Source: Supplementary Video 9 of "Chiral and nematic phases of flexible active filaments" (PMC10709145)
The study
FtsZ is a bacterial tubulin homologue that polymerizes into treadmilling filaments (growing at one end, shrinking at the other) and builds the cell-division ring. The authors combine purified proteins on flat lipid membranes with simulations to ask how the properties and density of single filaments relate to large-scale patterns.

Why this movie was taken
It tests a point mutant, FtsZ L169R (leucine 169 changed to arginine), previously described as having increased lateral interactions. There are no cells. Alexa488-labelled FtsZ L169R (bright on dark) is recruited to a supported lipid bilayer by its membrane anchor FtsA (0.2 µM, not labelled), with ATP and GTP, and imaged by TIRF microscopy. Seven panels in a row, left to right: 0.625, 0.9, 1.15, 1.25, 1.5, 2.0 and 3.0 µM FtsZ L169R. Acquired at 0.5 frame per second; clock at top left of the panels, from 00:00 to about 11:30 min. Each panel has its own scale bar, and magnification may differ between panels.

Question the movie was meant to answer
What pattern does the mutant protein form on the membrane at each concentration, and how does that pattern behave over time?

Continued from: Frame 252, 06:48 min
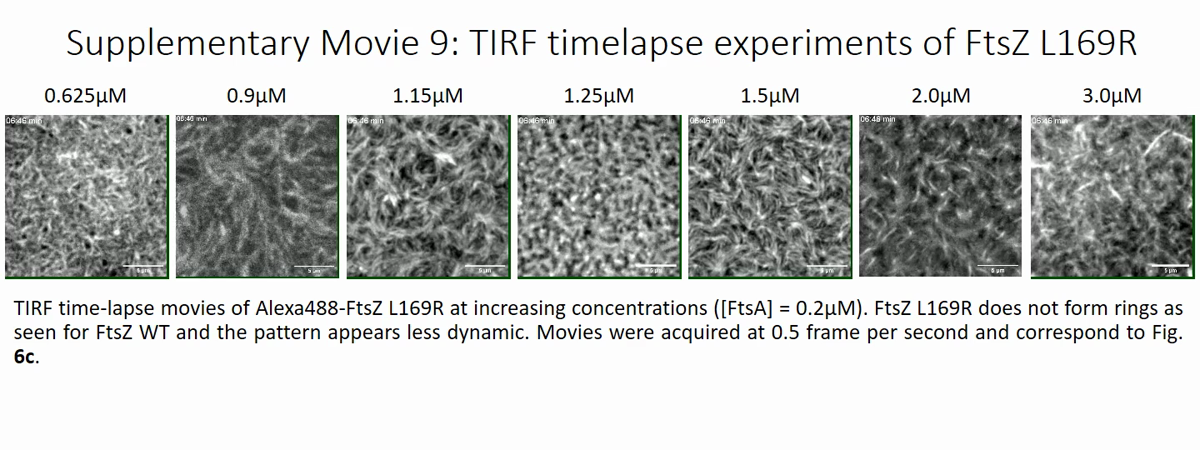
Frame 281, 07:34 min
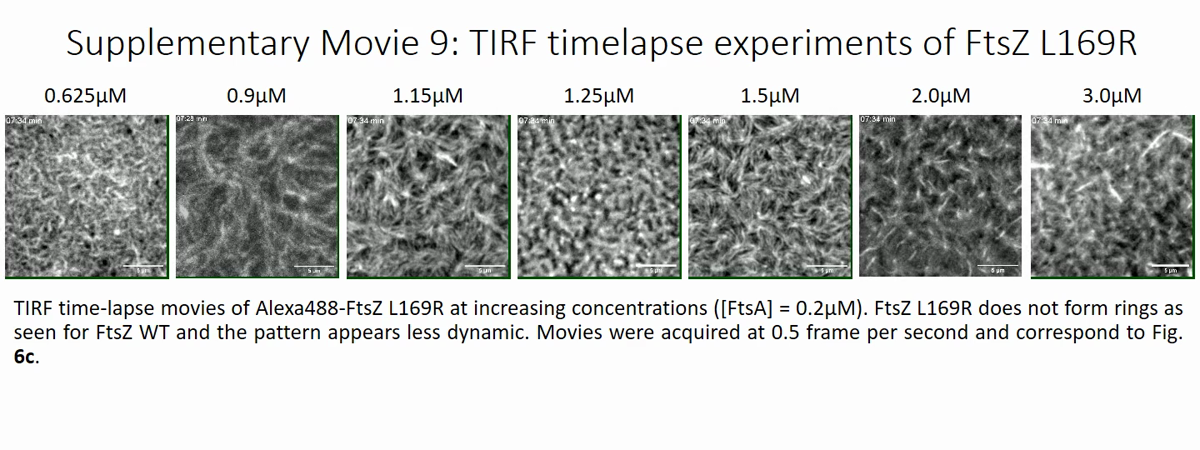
FtsZ L169R gathers its long bundles at 0.9 µM into a coarser, more open web before that recording stops at 07:28. Strands merge into fewer, better-defined tracks that curve around several rounded, filament-poor gaps, including the oval beside the junction and a dark gap about 2 µm wide at the foot of the trunk. Lateral attraction probably pulls filaments into these shared borders. Each border serves neighbouring gaps, so this is a branched network rather than a set of separate rings.

At 1.15 µM, the gap beside the upper clump stays dark for about half a minute, then partly fills as strands cross it, and the smaller curl loses its outline. The star-like junction at lower right and the clump persist.

At 1.5 µM, a long, nearly straight bundle appears in the upper left and stays for tens of seconds, probably by end-to-end alignment of shorter bundles. At 3.0 µM, the mid-field streak goes on lengthening from its lower end, slowly enough that it needs minutes to gain a micrometre, and the edge bundle endures. The 0.625 µM mesh rewires locally; the 1.25 and 2.0 µM patterns hardly change.

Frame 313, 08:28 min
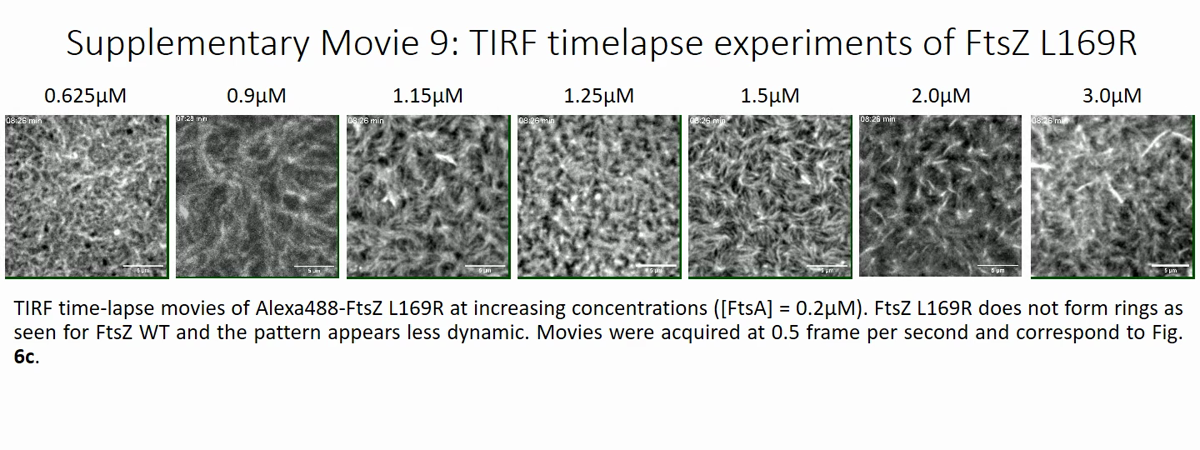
FtsZ L169R evens out its network at 1.15 µM, as bundles refill spaces they had bordered. The gap beside the upper clump fills within about 20 seconds after staying open for some five minutes, and the dark region at the lower edge fills more gradually. Meanwhile, the star-like junction at lower right loses its compact centre, and a new dark gap opens nearer the left clump. Filaments probably grow into the gaps as old lateral contacts loosen, so even long-lasting arrangements dissolve; the upper clump stays put. Slowly softening focus adds to the even look.

At 2.0 µM, arcs on their established paths become slightly more distinct, part of a slow gain in contrast since about 02:00, which suggests gradual bundling. At 3.0 µM, the edge bundle keeps its arch and the mid-field streak keeps its angle, now about 3.5 µm long. Growth without visible loss fits filaments that add subunits but rarely shed them. The long bundle at 1.5 µM breaks up into short ones.

The 0.9 µM recording has stopped at 07:28, so its unchanged web says nothing about stability. The 0.625 µM mesh rewires locally; the 1.25 µM mesh hardly changes.

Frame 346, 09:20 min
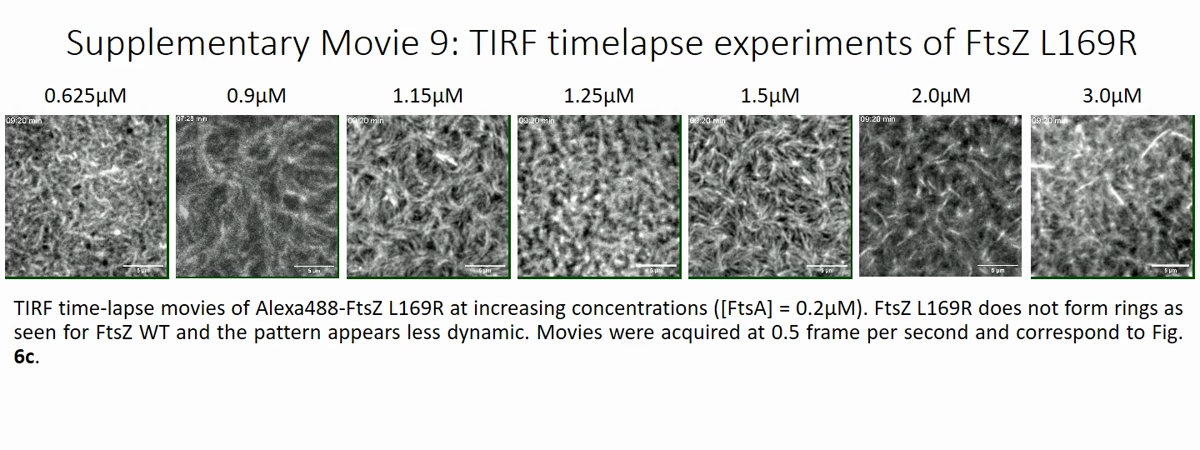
FtsZ L169R reopens at 1.15 µM a space it had just filled, so the evening-out was a passing state. The gap beside the upper clump returns within about 25 seconds, at the same site as before, and strands again run along its border. A long bundle crosses the lower left, and strands converge again at lower right before becoming less distinct. Neighbouring bundles or the clump probably bias where filaments lie, so the same gap recurs; lateral contacts bind each curved border into its neighbours, and no separate ring forms. Sharper focus accounts for much of the late fine detail, but the gap reopened earlier. The upper clump stays put.

At 2.0 µM, arcs fluctuate in brightness without leaving their paths. At 3.0 µM, the edge bundle keeps its arch, the left-edge streak remains, and the mid-field streak reaches nearly 4 µm. The stable, slowly lengthening bundles contrast with the thinner network at 1.5 µM, which rewires on this time scale. The 0.625 µM mesh also takes new paths, and a brighter streak has gathered near mid-field there. The 1.25 µM mesh is nearly static.

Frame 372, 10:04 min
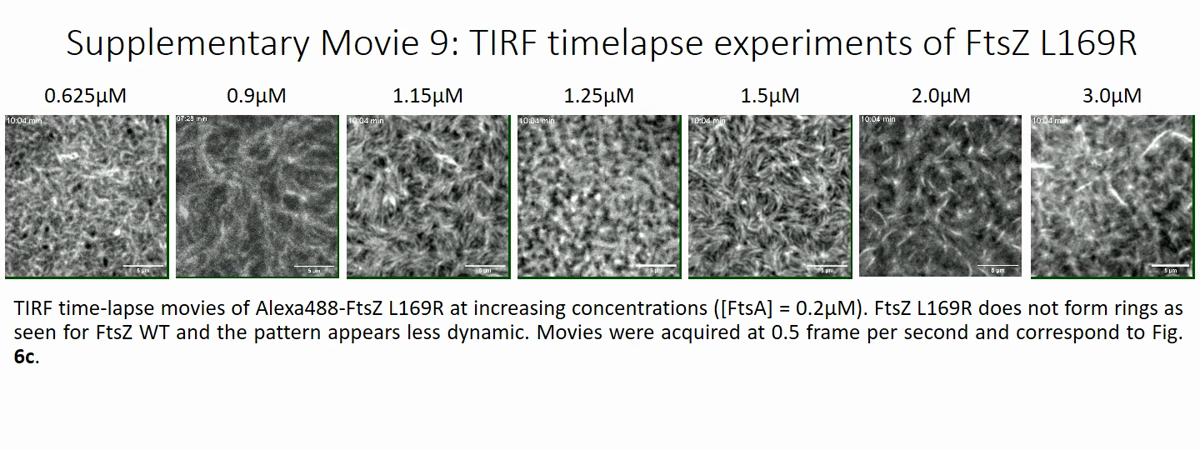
FtsZ L169R keeps bending bundles locally at 1.5 µM without letting them separate into rings. Over about 20 seconds, strands curve around a small filament-poor gap in mid-field, and the gap then loses its clear outline as strands cross it. Nearby, strands converge again close to the site where a small aster stood earlier, so that spot may favour capture. Mutant filaments are straight in companion force-microscopy recordings, so these bends probably belong to bundles: lateral contacts tie each curl to its neighbours before it can close. A compact bright clump to the right stays put throughout while the strands around it change course, consistent with slow exchange.

At 0.625 µM, the bright mid-field streak weakens but remains traceable, so it was probably a loose bundle, whereas the curled clump above and to its left persists. At 2.0 µM, arcs keep their paths. At 3.0 µM, the arched edge bundle, the left-edge streak and the mid-field streak all endure. The 1.15 µM network rewires around its reopened gap, the 1.25 µM mesh hardly changes, and the 0.9 µM panel remains stopped.

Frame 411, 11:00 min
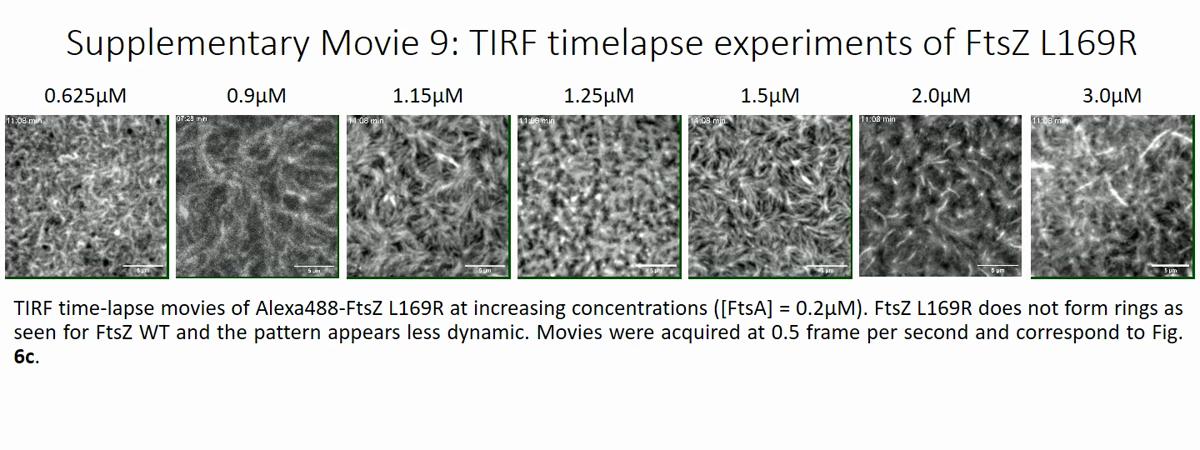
FtsZ L169R swaps a curved arrangement for a converging one at 1.15 µM, again without closing rings. By about 10:46, strands curve around a filament-poor gap below and left of the upper clump. That border then opens, and by 11:08 strands sweep in from several directions toward a junction right of mid-field. Filaments released from the loop's border have probably been captured by neighbouring tracks, since lateral contacts favour shared paths over isolated curls. Both bright clumps hold their places.

At 0.625 µM, the curled clump loses contrast and straightens a little around 10:40, then stands out again at the same site, so it is long-lived although its outline can change. The mid-field streak nearby frays into the mesh.

At 2.0 µM, arcs on their established paths are now more distinct than at any time since the first two minutes, which suggests slow bundling, although focus could contribute. At 3.0 µM, the left-edge streak remains, the arched edge bundle endures, and the mid-field streak has lengthened further at its lower end. The 1.5 µM network rewires locally, and the 1.25 µM mesh is nearly static.

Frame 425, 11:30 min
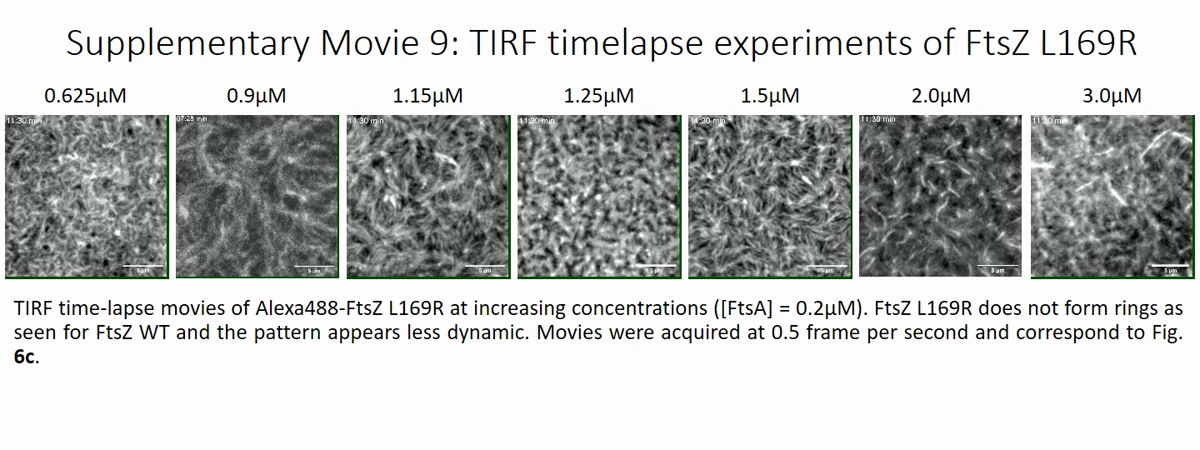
FtsZ L169R ends the recording still rearranging its thinner networks, so the mutant is neither fully frozen nor settling into rings. At 1.15 µM, the junction right of mid-field loosens over about 20 seconds, and its sweeping strands give way to finer, more evenly spread ones beside the persistent gap by the upper clump. Filaments probably leave the junction and are captured by neighbouring tracks; both clumps stay put.

At 2.0 µM, the arcs fade only slightly and hold their paths. At 3.0 µM, the arched edge bundle, the mid-field streak and the left-edge streak do too. All three have been there since the first frame, and the mid-field streak has gained about 1.8 µm in 11 minutes, roughly 2 to 3 nm/s, far below the 50 nm/s of wild-type ends (PMC6917738). The curled clump at 0.625 µM also remains.

Across the movie, stiff filaments, lateral attraction and slow turnover probably act together: bundles bend and swap partners but stay joined, and at 1.25, 2.0 and 3.0 µM they largely keep their places. The companion wild-type movie shows separate rings at 0.9 to 1.5 µM and loses its pattern sooner there, which supports the legend's "less dynamic" at those concentrations.

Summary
FtsZ L169R polymerizes into filaments that FtsA holds on the bilayer, where they align and bundle. At 00:00 networks already cover the membrane: fine meshes at 0.625 and 1.25 µM, short bundles at 1.15 and 1.5 µM, long splayed bundles at 0.9 µM, and arcs or streaks over a diffuse layer at 2.0 and 3.0 µM. These textures persist. Strands change course over tens of seconds at 0.625 to 1.15 and 1.5 µM, whereas the patterns at 1.25, 2.0 and, less strictly, 3.0 µM stay largely fixed.

At 0.9 µM, the opening aster flattens by 02:06, a second junction 2 to 3 µm away takes over by 02:44, and a loop beside it is closed from about 05:18 until that panel stops at 07:28. At 1.15 µM, a gap beside a bright clump opens by 02:44, fills briefly at 08:28 and reopens by 09:20. At 2.0 µM, a curl and many arcs keep their places from first to last frame. At 3.0 µM, an arched bundle and several streaks do the same, and one streak slowly lengthens.

Stiff filaments, lateral attraction and slow subunit loss probably combine to keep bundles joined. Individual filaments and subunit exchange are not resolved, and focus changes sharpen or blur some frames, notably at 1.15 µM near 04:40, 06:48 and 09:05.

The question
The movie answers the question well for pattern and partly for dynamics. L169R forms connected networks of bundles at all seven concentrations, and no field of separate rings appears; 00:00, 05:18 and 11:30 show this best. Curls and loops occur, and some last for minutes, but they stay joined to their neighbours.

All fields span about 20 µm, so differences in texture are real within this movie. They do not follow concentration steadily, and each condition is one field.

The companion wild-type movie gives a comparison. After about 4.5 minutes the wild-type pattern has nearly lost its resemblance to its start at 1.25 and 1.5 µM (correlation below 0.1), while the mutant keeps about 0.8 and 0.4. At 0.625 and 0.9 µM the mutant also changes more slowly over the first minutes. At 2.0 and 3.0 µM both proteins hold their pattern, so "less dynamic" is supported mainly below 2.0 µM. Fixed background and focus may inflate these values.

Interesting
First, the mid-field streak at 3.0 µM gains about 1.8 µm at its lower end in 11 minutes, roughly 2 to 3 nm/s, against 50 nm/s for wild-type ends (PMC6917738). It shows no loss that would balance this gain. That fits the low GTPase activity and inhibited depolymerization reported for L169R (PMC11473364). The growth is clear; slow subunit loss is my reading. Photobleaching recovery or single-molecule lifetimes in the streak would test it.

Second, bundles bend into loops at 0.9 µM and curls at 2.0 µM, although companion force-microscopy recordings show straight mutant filaments. Curvature may therefore arise when many filaments are held side by side and share a bend. I am fairly sure of the loops and unsure of the cause. Imaging the same loops at higher resolution would show whether filaments bend or splay.

Third, some sites keep being used: the gap beside the 1.15 µM clump refills and reopens, and strands at 1.5 µM converge twice on one spot (05:18 and 10:04). Remaining filaments may template replacements, or the bilayer may differ there; round gaps at 0.625 µM that never fill suggest defects do exist. Imaging the bare bilayer beforehand would separate these.

